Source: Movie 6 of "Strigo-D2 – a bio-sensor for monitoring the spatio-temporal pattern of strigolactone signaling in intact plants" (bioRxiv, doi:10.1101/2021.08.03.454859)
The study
The authors build a two-colour fluorescent sensor for signalling by strigolactones, a class of plant hormones, express it throughout Arabidopsis thaliana seedlings, and test how it behaves in different tissues and cell types.

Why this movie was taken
To compare two cell types, pavement cells and guard cells, in the cotyledon epidermis of a 4-day-old seedling given the strigolactone (+)-5-deoxystrigol (0.5 µM in the matching figure). Green is SMXL6-D2-mVenus, a fragment of a protein whose abundance is controlled by strigolactone signalling. Magenta is nuclear mCherry, the reference, driven by the same 35S promoter from the same transgene. Overlap of the two looks pale or white. The mVenus/mCherry ratio is the sensor readout. Single panel, confocal overlay; the methods describe maximum projections of z-stacks with 5 µm steps. The printed clock is time after treatment, 0 to 87.5 min (36 frames, about 2.5 min apart); per the methods, the time-zero image was taken just before the hormone was added. Scale bar 50 µm. Movie 1 also shows cotyledons; this file is labelled Movie 6.

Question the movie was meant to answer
Do the green and magenta signals change after (+)-5-deoxystrigol is added, when, and is the time course the same or different in pavement and guard cells?

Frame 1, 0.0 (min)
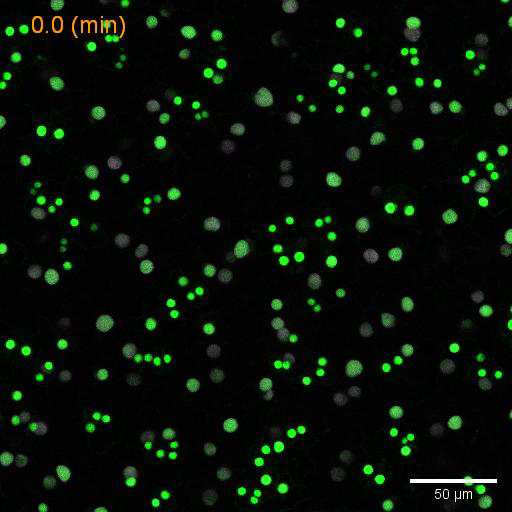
The cotyledon epidermis is carrying a reporter of strigolactone perception in each nucleus. From other work, strigolactone binds and is hydrolysed by the receptor D14, which then engages the F-box protein MAX2; this SCF ubiquitin ligase marks SMXL6-family repressors for proteasomal destruction, releasing the genes they hold down. The D2 fragment of SMXL6 retains enough of this to be degraded on cue, so mVenus should fall where the pathway fires, while mCherry, from the same transgene, controls for expression.

This is the untreated baseline, and SMXL6-D2-mVenus has accumulated in most nuclei, so D2 synthesis exceeds its breakdown. Small, round nuclei, often in close pairs, are probably those of guard cells flanking a pore and of other young stomatal-lineage cells; they are strongly mVenus-dominated. Larger nuclei, probably of pavement cells, whose nuclei grow by endoreduplication, show a more even mix with mCherry. A further set is dim and nearly neutral, with little mVenus excess; these may be pavement cells with faster basal D2 turnover, or deeper cells.

The cells thus start from different ratios, through differing turnover, expression or mCherry maturation. The hormone will test whether each type loses mVenus, and how fast, relative to its own start.

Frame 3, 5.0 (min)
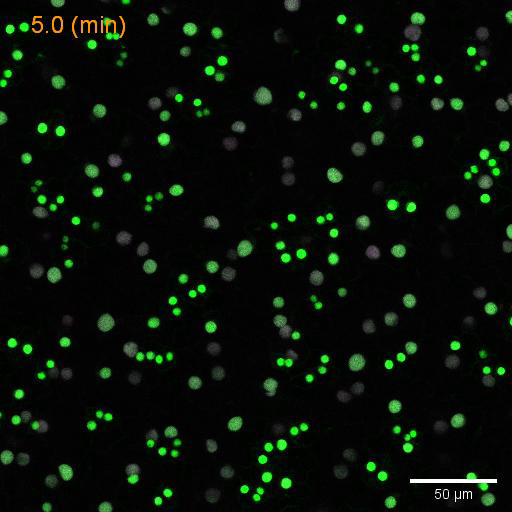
Five minutes after the hormone was added, most epidermal cells still hold their D2 pool: the small paired nuclei, probably of guard cells, stay as strongly mVenus-dominated as at baseline, and most of the large, probably pavement-cell, nuclei keep their mix. A lag is expected. 5-Deoxystrigol must cross the cuticle and wall, be bound by D14, and bring SCF-MAX2 to D2, while ongoing 35S-driven synthesis refills the pool.

The only hint of change is in a few large nuclei that began nearly neutral, which now lean slightly toward mCherry. Where D2 is scarce, a small loss would tip the balance soonest, so this could be the first degradation in probable pavement cells. The shift is faint, though, and a change in nuclear depth could alter these dim signals, so it needs to continue before it counts as a response. Clear loss of mVenus has not begun in either cell type.

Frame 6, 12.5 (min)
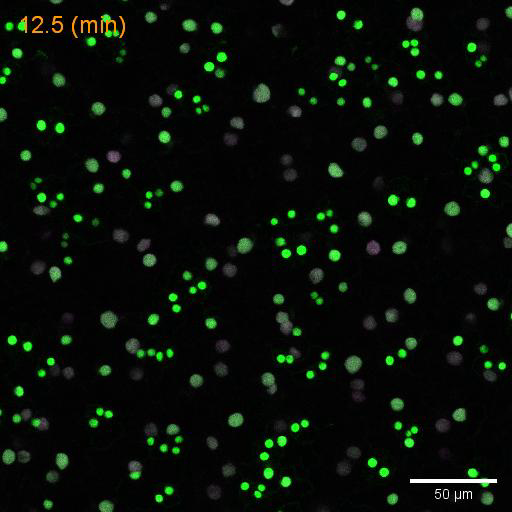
Probable pavement cells are now beginning to lose D2. The faint lean toward mCherry seen at 5 min has persisted and deepened. Among the large nuclei that began nearly neutral, several have become slightly more mCherry-weighted, and the mixed ones look a little paler as their mVenus excess shrinks. The drift is gradual and in one direction over successive time points while mCherry holds steady, which fits degradation starting to outpace resynthesis better than flicker or a change in nuclear depth. It is still small, roughly a tenth of the starting mVenus. Neutral, mixed and mVenus-rich large nuclei have all lost about the same fraction, so pavement cells seem to be responding in step. Only those already near balance show it as a tip toward mCherry, and many others keep a clear mVenus excess.

The small paired nuclei, probably of guard cells, remain strongly mVenus-dominated. They may perceive the hormone more slowly, have less D14 or SCF-MAX2 activity, or simply hold a larger pool. Their brightness is at the top of the display range, which would hide a modest early loss, so a true difference in timing is not yet established.

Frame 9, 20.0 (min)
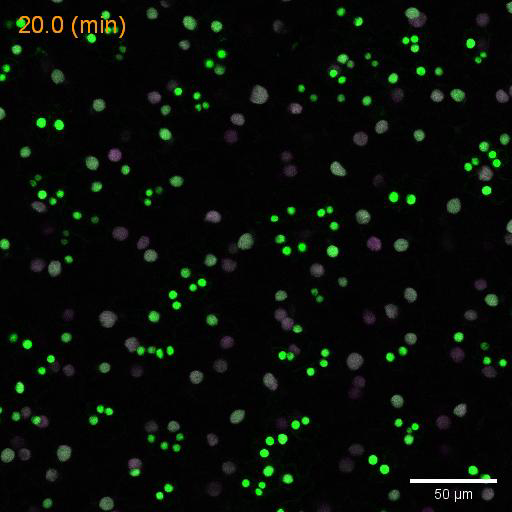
Pavement cells are now clearly degrading D2. The large nuclei have shifted the same way, losing about 30% of their starting mVenus whatever ratio they began with. Those that were neutral now lean to mCherry, those with a modest mVenus excess have reached neutral, and the richest have paled but still keep an excess. The reference stays steady as mVenus drops, so this looks like selective loss of D2 rather than nuclei leaving focus or a general fall in expression. The likely cause is hormone-bound D14 recruiting SCF-MAX2 to D2, with proteasomal removal now outpacing 35S-driven synthesis. The shared fractional loss means that the spread among pavement cells mostly reflects unequal starting ratios rather than different onset times.

Most small paired nuclei, the probable guard cells, remain strongly mVenus-dominated. The cell types are therefore visibly diverging, although near-saturated display could still hide partial loss in guard cells. Some smaller, less bright nuclei have begun to pale slightly, perhaps small pavement or stomatal-lineage cells. Their loss, about a tenth, is behind that of the large nuclei.

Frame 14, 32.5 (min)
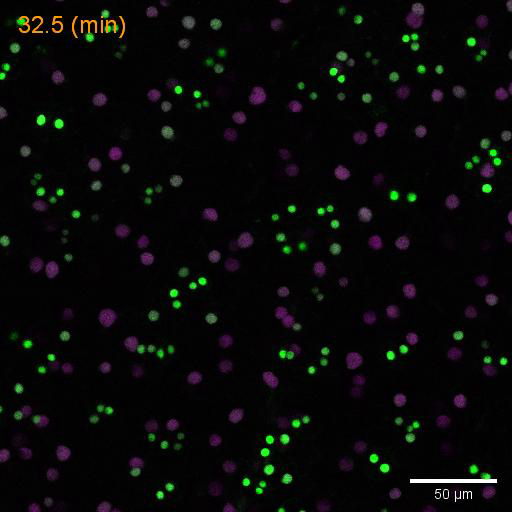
Pavement cells have now removed most of their D2 pool, and this is the steepest phase of loss so far: the large nuclei fall from about 70% of their starting mVenus to about a quarter. Most of them have become mCherry-dominated. Those that were near-neutral at 20 min tipped first, by about 25-27.5 min, and those with more mVenus passed through neutral and followed. This order supports a shared onset from unequal starting ratios. The steady mCherry argues for selective degradation, probably because SCF-MAX2 is now fully engaged and far outpaces resynthesis.

A middle class has joined in: medium-sized nuclei that were clearly mVenus-rich at 20 min are now pale or neutral. They are probably smaller pavement cells or stomatal-lineage cells. Small nuclei that are dim enough to read without saturation have also lost about half of their mVenus, so they trail pavement cells by less than 10 min in fractional loss, and their rich starting ratio is what keeps them mVenus-dominated.

The brightest widely spaced pairs, the probable mature guard cells, give no clear ratio shift. Several pairs dim strongly from about 22.5 min, but mVenus and mCherry fall together, so these cells have probably drifted out of the imaged depth. Near-saturated display means partial loss in the others cannot be excluded.

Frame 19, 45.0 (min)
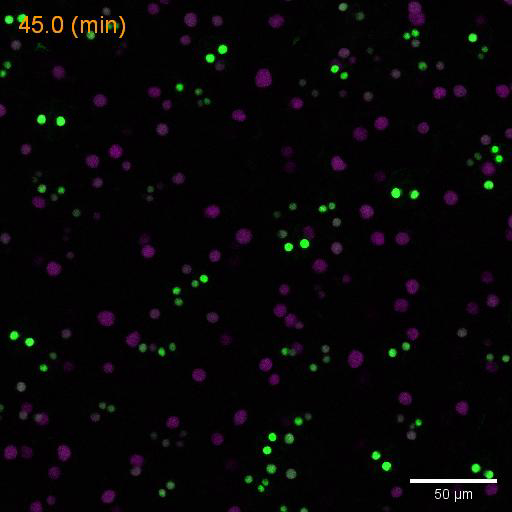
The small-nucleus class that I had lumped together as probable guard cells is now splitting in two. Widely spaced pairs of bright nuclei, the best candidates for mature guard cells, still hold strong mVenus. Their centres are too bright for the display to show a loss, but the unsaturated rims of these nuclei have dimmed to about 60% of their starting value while mCherry has not fallen. Guard cells have therefore probably begun to lose D2 behind the clipped signal. At the same time, large nuclei keep less than a tenth of theirs, so guard cells are truly slower, and not merely richer at the start.

Many smaller nuclei, clustered close together, are steadily losing D2; these are more likely young stomatal-lineage cells or their small sisters. They pale toward neutral, and more than a quarter of the small nuclei have already become weakly mCherry-dominated. Their reference persists, so this is degradation.

Pavement cells are nearly finished: the large nuclei are almost pure mCherry, and the medium class has passed through neutral to follow them. Loss thus appears graded, from pavement cells to small immature cells to guard cells, perhaps reflecting D14-SCF-MAX2 capacity or hormone access. The guard-cell pairs that faded in both markers before 35 min brighten abruptly in both at 37.5 min with a field shift, so they were out of depth and had not cleared their D2.

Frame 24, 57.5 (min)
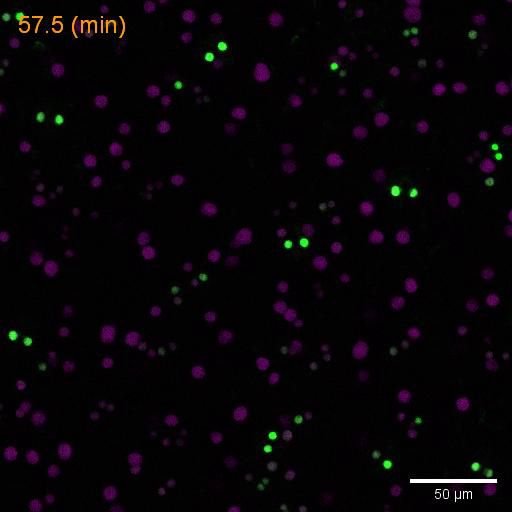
The small, clustered cells, probably immature stomatal-lineage cells, have now cleared most of their D2. Nuclei that were mVenus-rich at 45 min pass through neutral, and about three quarters of the small nuclei end weakly mCherry-dominated, following the pavement-cell path later. Their persisting reference strengthens the case for selective degradation. Pavement cells have little mVenus left to lose and are near their floor, so the hormone response is holding there against continued synthesis.

Guard cells are now visibly losing D2 and diverging among themselves. In the pair next to the scale bar, one sister begins to fade at about 50 min and by 57.5 min holds only about a third of its mVenus, while its partner is still bright and mCherry is steady in both. A sister in the bottom-right pair and one in the upper-left pair also pale without losing mCherry. Those are ratio shifts, which a depth change would not produce, so they point to degradation in individual guard cells. Several other pairs still hold strong mVenus. A brief loss of both markers at about 47.5 min, recovered by 50 min, affects some large nuclei and is a focus shift, not a response.

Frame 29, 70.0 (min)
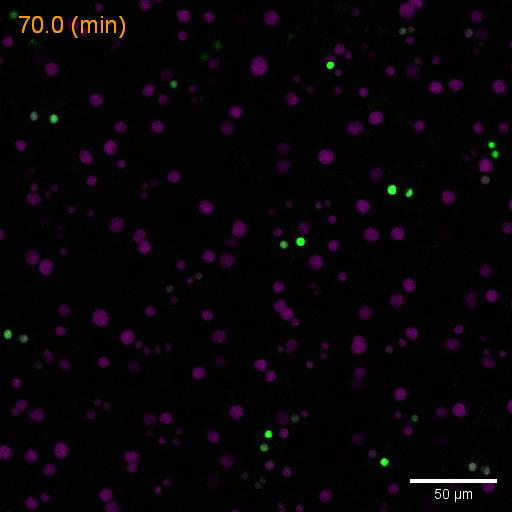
More guard cells are now losing D2. In several widely spaced pairs, mVenus falls steadily and at least one sister becomes pale or near-neutral; one sister beside the scale bar has become weakly mCherry-dominated next to a partner that is still bright. A focus change should dim both markers, so these ratio shifts, with mCherry held, point to degradation, late rather than absent.

Sisters often differ, which suggests each cell's own starting pool or degradation capacity sets its timing. In other work, dye injected into mature guard cells does not spread, although plasmodesmata have been seen in the walls between sister guard cells of some species (PMC9917297). Poor exchange between sisters would let the difference persist, but that is a guess here. A few guard cells still look fully loaded, though saturation could hide partial loss. One pair near the upper edge dims abruptly at 65 min and blurs as its mCherry falls too, so it has probably left the imaged depth.

Most of the remaining small, clustered cells pass through neutral toward mCherry, while pavement cells stay at their floor, with no sign of D2 recovery.

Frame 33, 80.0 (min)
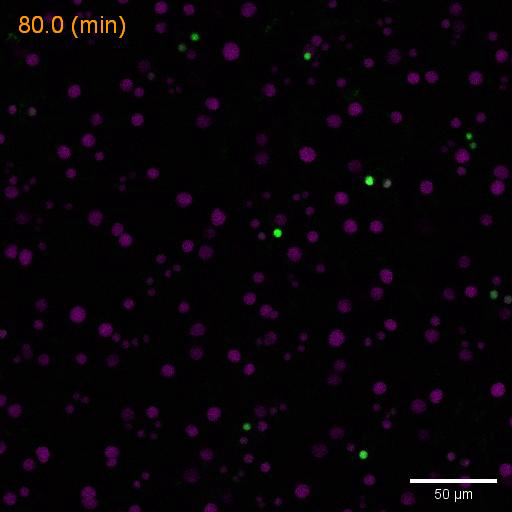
Degradation has now reached most of the guard cells. In the widely spaced pairs, the leading sisters go from mVenus-rich through neutral, and in the central pair and the upper-left pair, one becomes weakly mCherry-dominated. Lagging sisters follow: the upper-left pair's second cell is now near-neutral, and both cells of the bottom-right pair have tipped to mCherry. Because mCherry holds as mVenus falls, D2 is being lost selectively. Guard cells thus run the same course as pavement cells, with those that tip doing so roughly 50 min later, so they can evidently perceive the hormone. Once their fall becomes readable, mVenus halves in about 8 min, no slower than in pavement nuclei (about 11 min). That points to a delay or a larger pool more than to permanently weak D14-SCF-MAX2 turnover.

A few individual guard cells still hold strong mVenus beside depleted sisters, which supports cell-by-cell timing. The upper pair that blurred at 65 min returns bright at 75 min, still rich in mVenus, and dims again at 80 min in both markers, confirming a depth change there. The tissue also slides about 10 µm sideways at 80 min and carries the left-edge pair out of view.

Pavement and small clustered cells remain mCherry-dominated, so signalling still outpaces D2 resynthesis.

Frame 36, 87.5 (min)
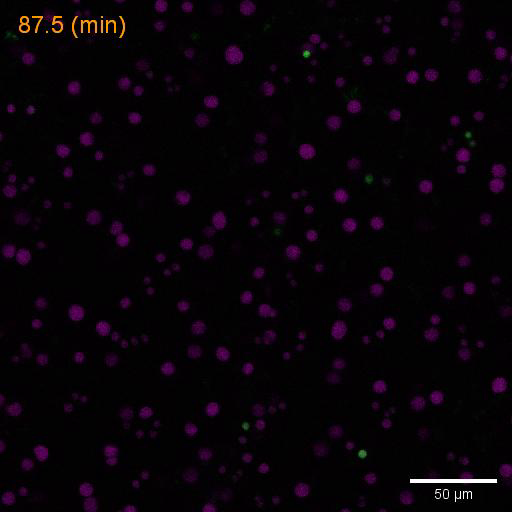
Guard cells continue to clear D2, but only some of the fading in this last interval can be credited to degradation. In the upper-left pair, now at the field's left edge, the lagging sister passes from near-neutral to mCherry-dominated, matching its partner. The bright guard cell near the scale bar loses about 40% of its mVenus at steady mCherry, and the bright sister in the lower central pair also falls while its mCherry largely holds, beside a partner that had already tipped. In the right-edge pair, mVenus falls further than mCherry and one nucleus reaches near-neutral. These are ratio shifts, as expected if SCF-MAX2 is removing D2.

Other drops are less certain. Both sisters of the right-of-centre pair and both of the central pair fade in mVenus and mCherry together, and the upper pair fades to near background. These guard cells have probably drifted out of the imaged depth, while pavement nuclei stay visible.

Pavement and small clustered cells remain at their floor, with no D2 recovery. Both cell types thus respond in the same direction, but guard cells finish later and cell by cell, and a few still retain mVenus. The movie does not show whether pool size, hormone access or D14-SCF-MAX2 capacity sets that delay.

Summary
Strigolactone-bound D14 is known to recruit SCF-MAX2 to SMXL6-family repressors for proteasomal destruction. SMXL6-D2-mVenus therefore falls where perception occurs, while mCherry persists as the reference. Before treatment, D2 filled most nuclei, with the highest ratios in small nuclei. Large nuclei, probably of pavement cells, lost mVenus in step: about 8% by 12.5 min, 30% by 20 min, nearly three quarters by 32.5 min and over 90% by 45 min. Small, clustered nuclei, probably stomatal-lineage cells, trailed by less than 10 min in fractional loss, but being richer they tipped to mCherry later, around 45-57 min. Widely spaced pairs, the best guard-cell candidates, still looked bright at 45 min, although their unsaturated rims had dimmed to about 60%. Single sisters faded openly from about 50 min, and most of the cells that could be followed tipped to mCherry at 65-82 min. No cell type recovered, so degradation kept ahead of 35S-driven synthesis. Steady mCherry and staggered timing favour regulated degradation over a general fall in expression or bleaching, though this movie has no mock treatment. The paper's other cotyledon movie shows the same order.

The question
Largely answered. The ratio falls in both cell types because mVenus is lost while mCherry remains. Pavement cells change from 12.5-20 min and lose half of their mVenus by about 26 min. Guard cells change openly from about 50 min, and their rims suggest half is lost near 50 min. Their tip to mCherry comes roughly 50 min after that of pavement cells; about half of this gap is slower loss and the rest probably reflects their richer start. The 45 min frame shows the contrast best: large nuclei are mCherry-dominated beside mVenus-bright pairs. The 57.5, 70 and 80 min frames show guard cells following. Less certain are guard-cell onset, since the display clips their nuclei, and complete clearance, since some pairs left the imaged depth or field and a few kept mVenus at the end. Dimming of several pairs at 22.5-35 min hit both markers and reversed, so it was a depth change. Cell types are inferred from nuclear size and spacing, without outlines.

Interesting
1. Sister guard cells lose D2 at different times. In the pair by the scale bar, one tipped by 65 min and the other still held mVenus at 87.5 min, with steady mCherry in both. Poor exchange between sisters could let each follow its own pool or degradation capacity. Confident of the difference, not of its cause. Test with finer z-steps, per-nucleus ratio traces and a photoactivatable tracer.

2. Probable stomatal-lineage cells have intermediate timing, so D2 loss may slow as guard cells mature, perhaps through changing D14 or MAX2 levels or hormone access. Fairly confident of the timing, not of identity. Test by crossing the sensor to stage markers such as SPCH, MUTE and FAMA reporters and measuring D14 per stage.

3. Among large nuclei, starting ratio sets when a cell tips but not how fast it responds: neutral, mixed and mVenus-rich nuclei lose the same fraction at the same time, yet tip at about 14, 21 and 30 min. Time of colour change therefore overstates differences in perception. Confident within pavement cells. Guard cells appear to add a real lag, moderately confident given clipping. Test by fitting unsaturated decay curves for lag and rate, with a hormone dose series, cycloheximide to stop resynthesis, and *d14* plants and mock treatment as controls.

